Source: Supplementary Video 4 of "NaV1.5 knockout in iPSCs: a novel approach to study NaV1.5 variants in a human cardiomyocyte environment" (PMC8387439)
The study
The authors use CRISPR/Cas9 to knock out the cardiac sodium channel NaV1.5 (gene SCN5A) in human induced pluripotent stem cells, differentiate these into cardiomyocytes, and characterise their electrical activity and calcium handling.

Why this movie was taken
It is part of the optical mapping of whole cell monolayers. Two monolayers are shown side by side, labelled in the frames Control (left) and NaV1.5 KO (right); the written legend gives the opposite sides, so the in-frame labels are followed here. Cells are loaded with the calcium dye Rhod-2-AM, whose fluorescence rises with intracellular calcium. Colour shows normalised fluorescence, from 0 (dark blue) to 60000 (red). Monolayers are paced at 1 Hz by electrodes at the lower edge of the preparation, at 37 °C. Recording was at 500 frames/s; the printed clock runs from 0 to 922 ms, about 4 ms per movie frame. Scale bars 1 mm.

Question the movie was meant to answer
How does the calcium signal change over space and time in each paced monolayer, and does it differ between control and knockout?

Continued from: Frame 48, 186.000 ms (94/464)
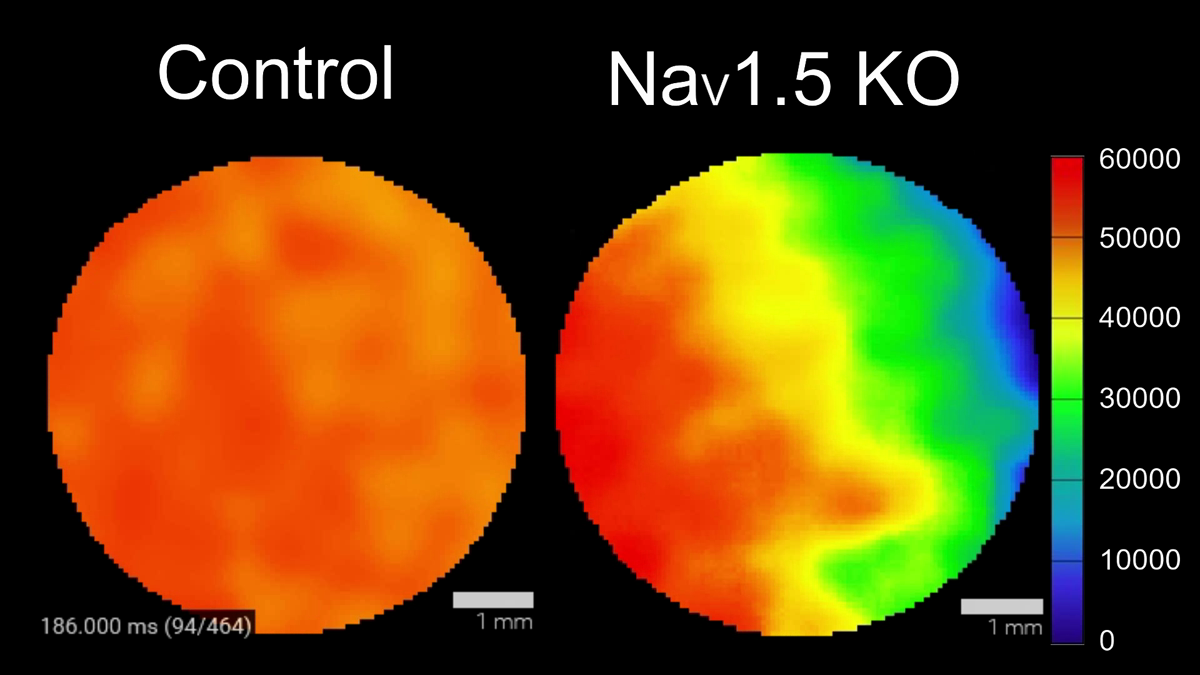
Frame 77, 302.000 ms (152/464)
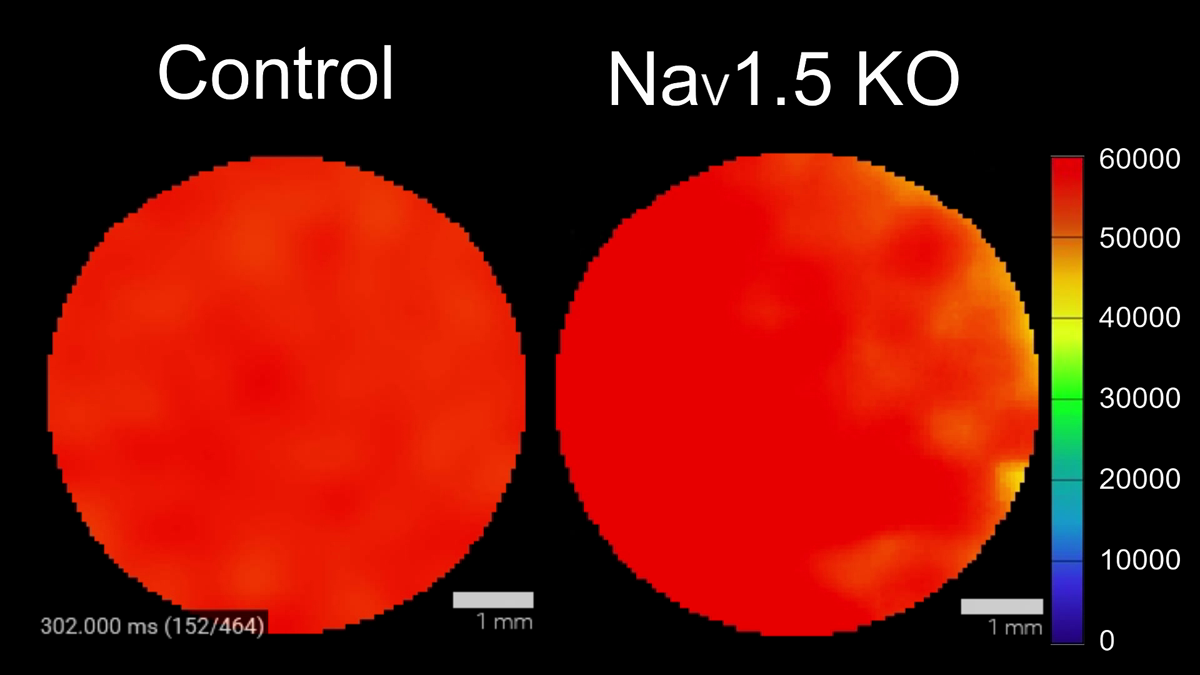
Every knockout cell in view has now fired, so the sheet has moved from recruiting cells to filling them with calcium. The far-rim crescent had left diastole by about 206 ms, against about 46 ms for the control's far edge. By 302 ms those last cells reach mostly 49,000–53,000, roughly 110 ms after firing, where the knockout's first cells read about 50,000 and the control about 45,000 at a similar delay. This supports normal-paced calcium entry and release once cells are excited, with slow conduction as the main defect.

The old gradient is fading because early cells have been at the top of the scale since about 240 ms, while late cells catch up. Their plateau may be partly a normalisation ceiling. A small far-rim pocket still lags near 45,000, whereas islands on the far flank rose ahead of neighbours, probably reflecting local calcium handling or dye differences.

The control has crept to about 54,000–56,000. Neither sheet shows clear decay, so supply still matches or exceeds SERCA and exchanger removal, perhaps with slow Rhod-2 reporting contributing.

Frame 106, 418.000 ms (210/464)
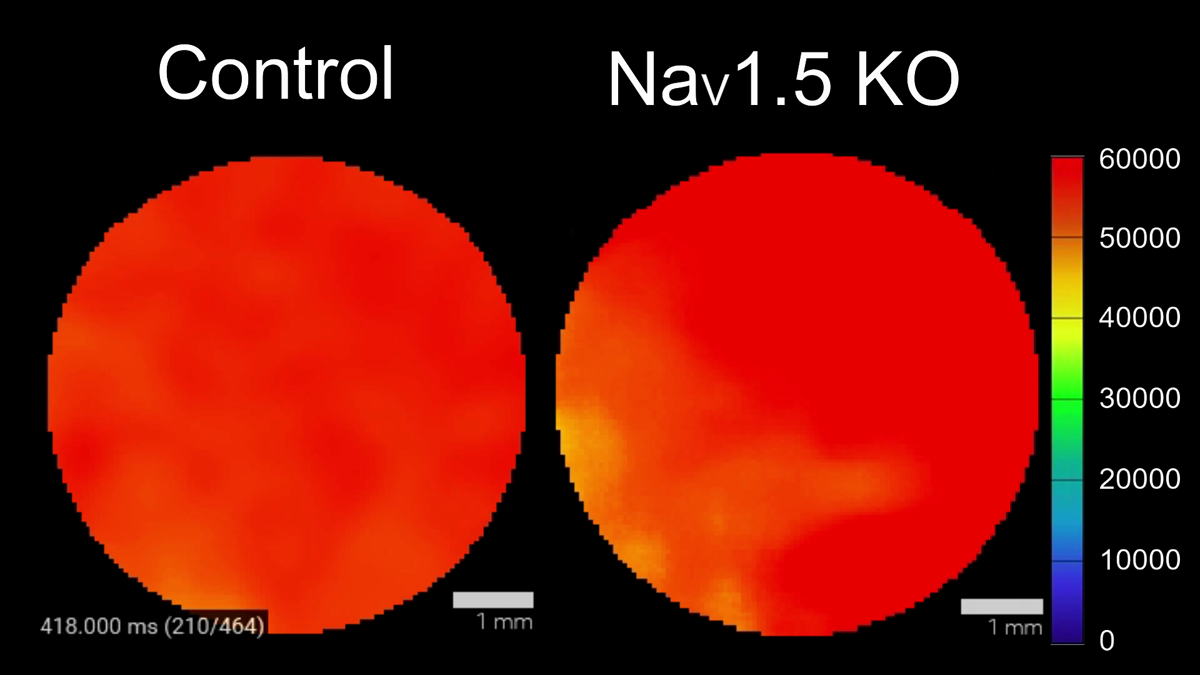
The earliest knockout cells have begun clearing calcium, so the sheet is now relaxing roughly in the order it was excited. Its late cells filled to near the scale ceiling by about 358 ms, when Rhod-2 was just starting to fall at the entry edge. That edge is now near 47,000–52,000, and the decline has moved inward about 2 mm in 60 ms, similar to the front's 3–4 cm/s. This suggests that the delay is inherited from firing, with repolarisation probably letting SERCA and sodium-calcium exchange overtake supply.

A tongue of earlier decay reaches past mid-sheet along the path of the old bulge, beside a patch still at the ceiling; the patch includes the late-fired cells beyond the old notch, though local differences in repolarisation or removal could contribute.

The control remains mostly at 53,000–56,000, with perhaps the first dip at its lower rim. About 400 ms after firing, the knockout's entry-edge cells have therefore fallen well below the control's, although clipping hides their exact peak.

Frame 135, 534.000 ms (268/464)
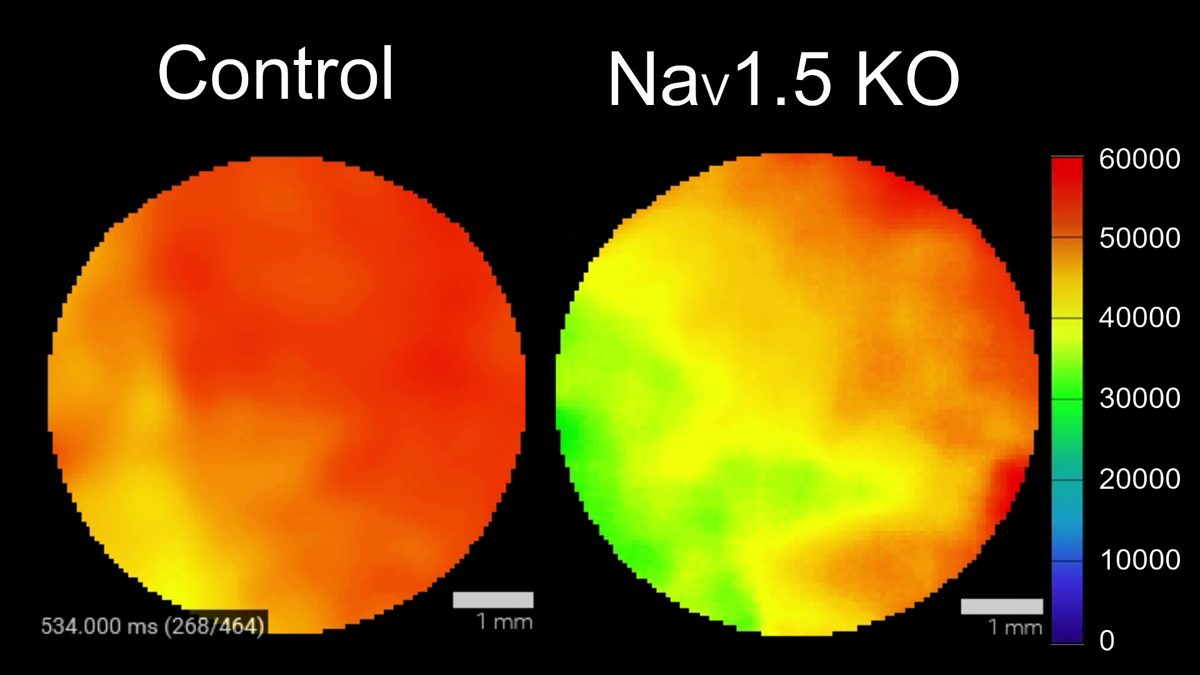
Calcium removal now dominates throughout the knockout sheet, while the control is only starting to relax. Knockout entry-edge cells have fallen to about 31,000–36,000. Far-flank cells left the ceiling by roughly 460–490 ms, and mostly read 48,000–52,000 now; two pockets on the far rim, among the last to fire, remain higher, one still at the ceiling. The patch beyond the old notch is falling too, but stays about 10,000 above the early-decaying tongue, so the boundary marks both recruitment and recovery.

Knockout cells are relaxing in the order they fired. Their fall below 50,000 is spread over about 115 ms, against about 140 ms for their firing, so late-fired cells spend slightly less time near the top, though clipping and lower late peaks could account for that.

The control's decay begins along its lower entry side, now about 42,000–48,000, while most of the rest stays at 50,000–55,000. Excitation crossed in under 50 ms, so this lag must partly reflect local differences in repolarisation or removal. The knockout's earlier decay could reflect a shorter plateau. Loss of late sodium current is one possible reason, but other hiPSC cardiomyocytes showed no tetrodotoxin-sensitive late current (PMC5511281), so this is a weak guess.

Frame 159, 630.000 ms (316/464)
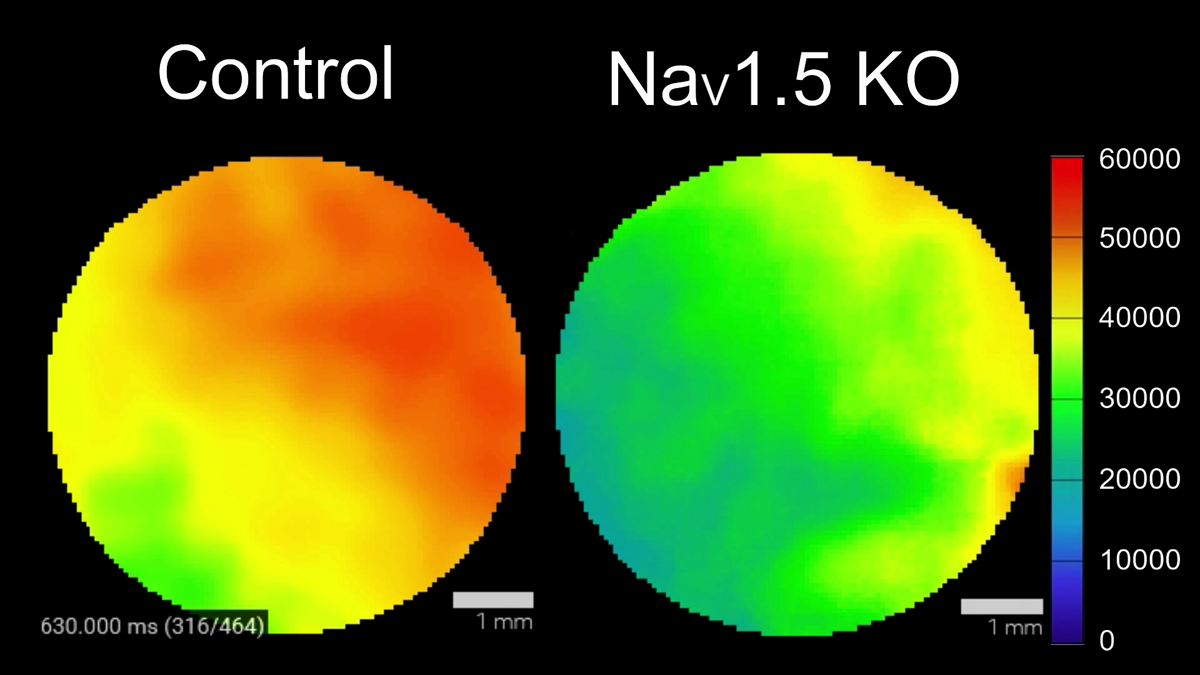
Both sheets are now relaxing, with the knockout well ahead. Knockout entry-edge Rhod-2 has fallen to about 20,000–25,000, while far-flank cells have left the plateau for roughly 36,000–42,000. Both have dropped about 10,000–12,000 in 96 ms, so SERCA and sodium-calcium exchange are clearing similar amounts in early- and late-fired cells.

The patch beyond the old notch now reads what the neighbouring tongue did about 65–75 ms ago, and it lagged the tongue by about 40–60 ms over the same levels on the way up. Late firing and filling therefore explain most of its delay. Timed from its own firing, the patch follows the rest of the sheet, whereas the tongue falls about 50 ms early, so the tongue is the unusual region, perhaps through earlier local repolarisation. Of the two late far-rim pockets, the upper is nearing its neighbours; the other remains near 47,000.

The control's decline has spread diagonally from its lower entry side, now about 33,000–40,000, while far cells hold 50,000–52,000. This relaxation gradient is much slower than the excitation wave, strengthening the case for regional differences in repolarisation or removal. Later control relaxation could also help explain its higher signal at the start.

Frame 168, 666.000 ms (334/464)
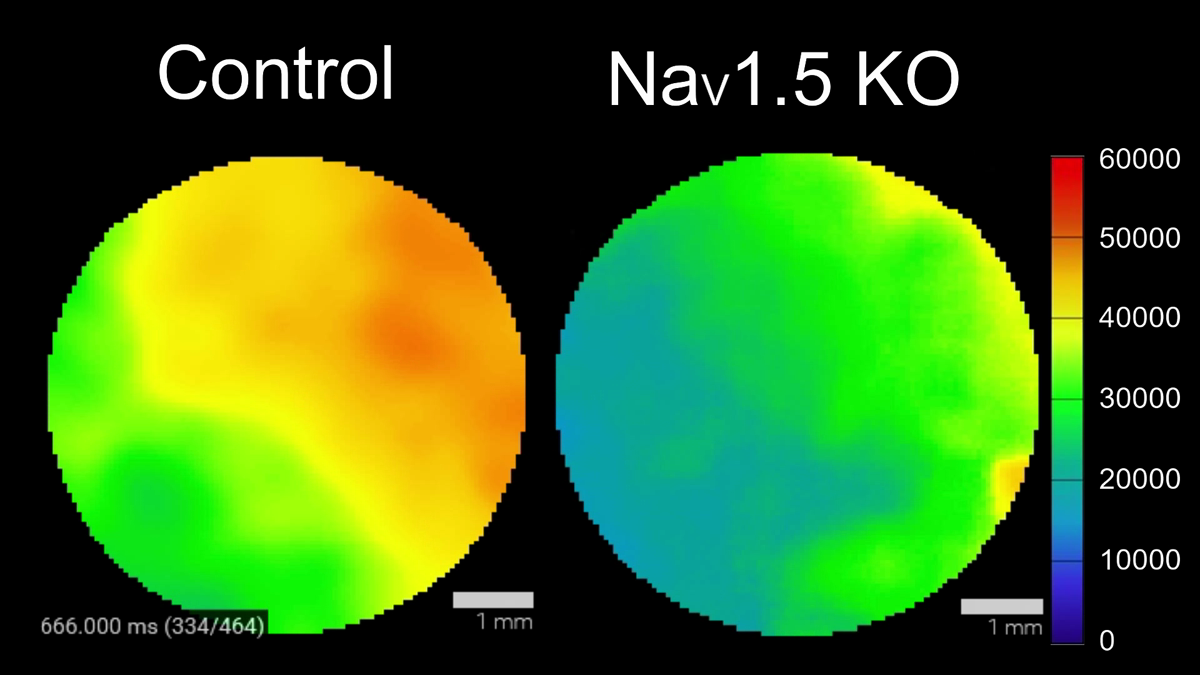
Both sheets are now in steady calcium removal. Averaged over each sheet, both lose about 4,000 in 36 ms, but the knockout does so from a lower level. Its entry-edge cells are near 16,000–20,000 and its far flank mostly at 32,000–37,000, and both fell by about 4,000–5,000. In the control, the lower entry side, now about 28,000–33,000, is falling faster than the far cells, which have lost only about 2,000–3,000 and still hold 47,000–49,000. The knockout's lead therefore probably comes mainly from starting to relax sooner, although normalisation makes rates of SERCA or exchanger removal hard to compare across genotypes.

The control's far cells are still rolling over the shoulder of their transient, so its diagonal gradient is steepening rather than holding steady. That fits staggered onset, perhaps from regional differences in repolarisation.

Knockout entry-edge cells are losing a little less in absolute terms, as removal should when calcium nears rest. The step at the old notch persists at about 8,000, and the far-rim pocket still lags near 44,000.

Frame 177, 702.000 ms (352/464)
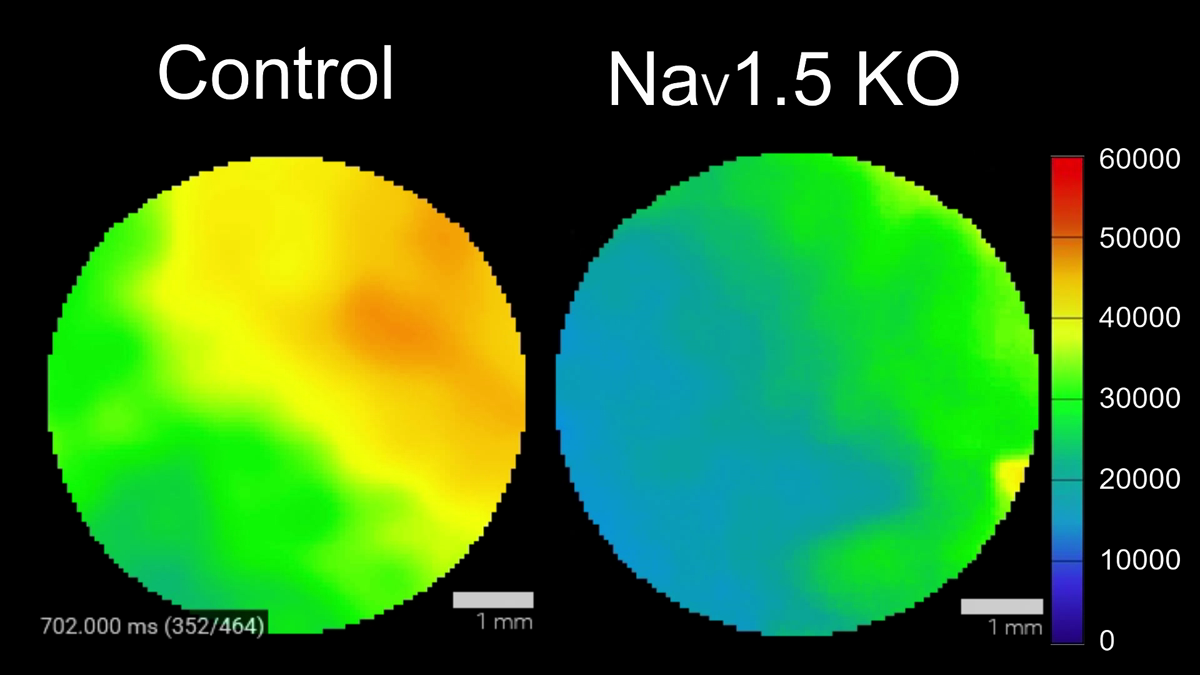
Both sheets are still clearing calcium, and the knockout's early-fired cells are now slowing as they approach rest. Over 36 ms, knockout entry-edge Rhod-2 fell by only about 2,500–3,000, to 14,000–17,000, while the fuller far-flank cells lost about 3,500, to roughly 30,000–33,000. A fall that shrinks with the remaining signal is what SERCA and sodium-calcium exchange should produce as they run short of free calcium, so the sheet's gradient is narrowing. The patch beyond the old notch follows the same course, with its step slightly under 10,000, and the far-rim pocket still lags near 40,000.

Control cells lost only about 2,000–3,000, leaving 25,000–31,000 on the lower entry side and 45,000–47,000 among far cells. The two genotypes now clear broadly similar amounts of calcium, so the knockout's lead still looks mainly like earlier onset of relaxation.

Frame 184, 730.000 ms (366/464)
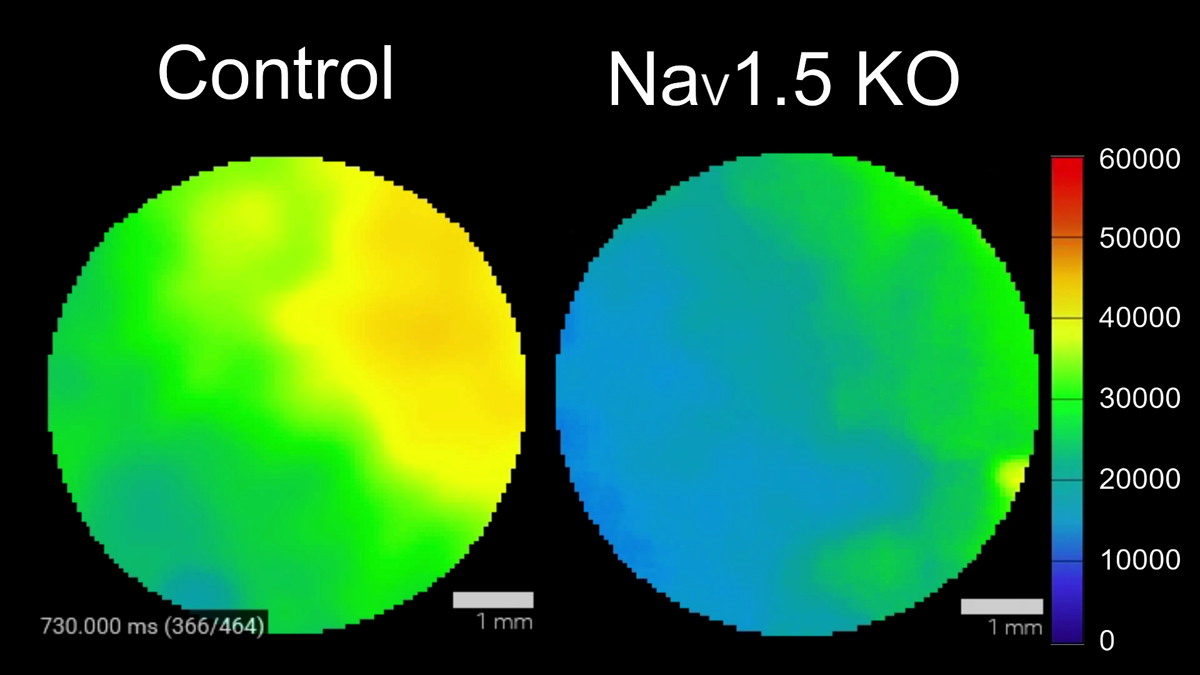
Both sheets keep clearing calcium, most cells losing an amount that roughly scales with what they have left. In 28 ms, knockout entry-edge Rhod-2 fell by only about 1,000–2,000, to 13,000–15,000, while the fuller far flank lost about 2,500, to 26,000–31,000. These are losses of about 8–11%. Control cells on the entry side lost slightly more, about 12–14%, and its far cells less, about 7%, to 42,000–44,000, because they are still early in relaxation. Nothing here points to a large difference in SERCA or exchanger removal between genotypes, so the knockout's lead comes mainly from earlier relaxation.

In the control, the upper middle band fell most, by about 5,000–6,000 to roughly 33,000–37,000, so relaxation is still working diagonally toward the far cells. The lower entry side is at about 22,000–26,000. If this pace holds, control far cells may not fully empty before the next 1 Hz stimulus, which could help explain their raised starting signal.

The knockout's old-notch step persists at about 8,000, and its late far-rim pocket is shrinking but remains near 37,000–38,000.

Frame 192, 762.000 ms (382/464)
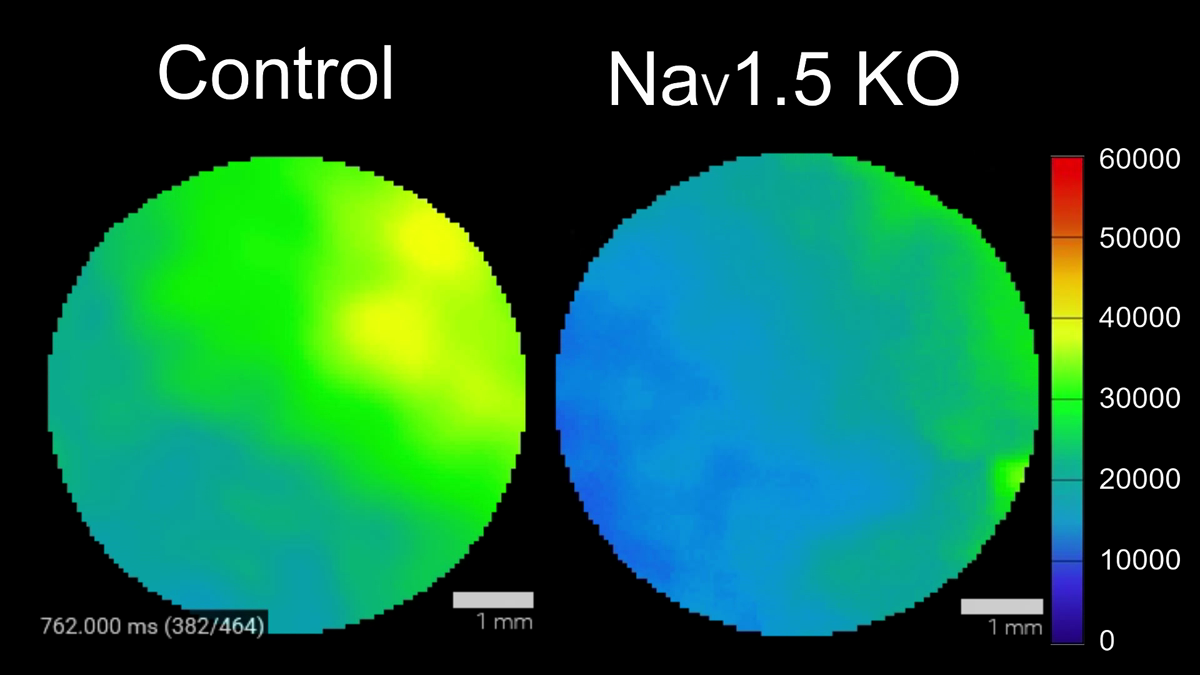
Late-relaxing cells are now catching up in both sheets. In the knockout, the patch beyond the old notch fell to about 18,000–20,000 while the tongue beside it lost little, so their step has shrunk to roughly 5,000. The patch has followed the tongue's course about 70–75 ms later throughout, so the step shrinks simply because the tongue is already flattening out. This favours different timing over the slower local removal that the step might have suggested. The far-rim pocket has also dropped, to about 31,000–33,000. Entry-edge cells are at 11,000–13,000.

Almost every knockout cell has now fallen through mid-scale. Those falls were spread over about 140 ms, the same as their rises, and each cell stayed above mid-scale for about 480–525 ms wherever it lay. Late-fired cells therefore do not have shorter transients at this level; relaxation follows firing.

Control far cells lost about 6,000, to 35,000–39,000, and the entry side reads mostly 18,000–23,000 with flickering patches. At this pace, far cells would still hold roughly 11,000 at the next 1 Hz stimulus. Incomplete removal thus remains a plausible reason for the control's raised starting signal, though that is extrapolation.

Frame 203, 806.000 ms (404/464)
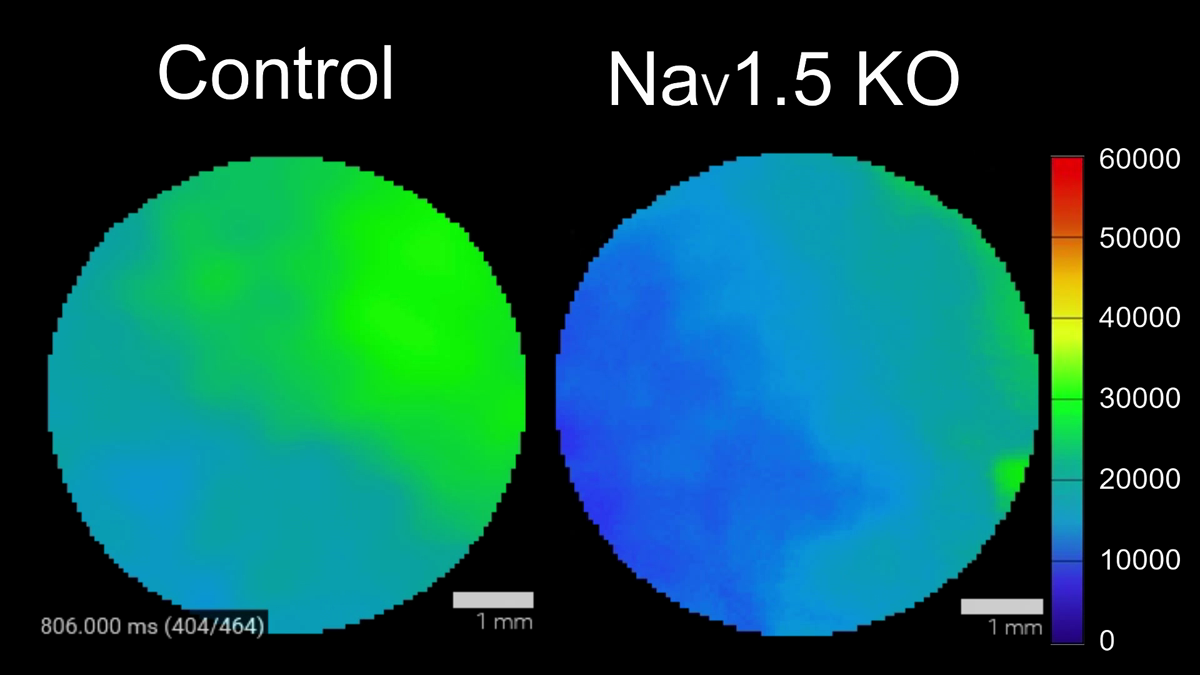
Calcium removal continues everywhere, and both sheets are becoming more even as the fuller, later-relaxing cells lose the most. Over 44 ms, control far cells fell by about 6,000, to 28,000–31,000, while the entry side lost about 3,500–4,000, to 15,000–20,000. That is roughly 16–18% in each region, as expected if SERCA and sodium-calcium exchange remove calcium in proportion to what remains. Control far cells would then still hold about 12,000–14,000 at the next stimulus.

The knockout's far flank lost a similar fraction, reaching about 19,000–24,000. Its entry-edge cells read 9,000–11,000, still a few thousand above their starting signal, so they are close to diastole but not yet there. The last pocket on the far rim has dropped to about 28,000–30,000.

The old-notch step has roughly halved, to about 3,000, because the patch fell by nearly 4,000 while the tongue beside it lost little more than 1,000. The catch-up has therefore continued, which again favours late timing in the patch over slower local removal.

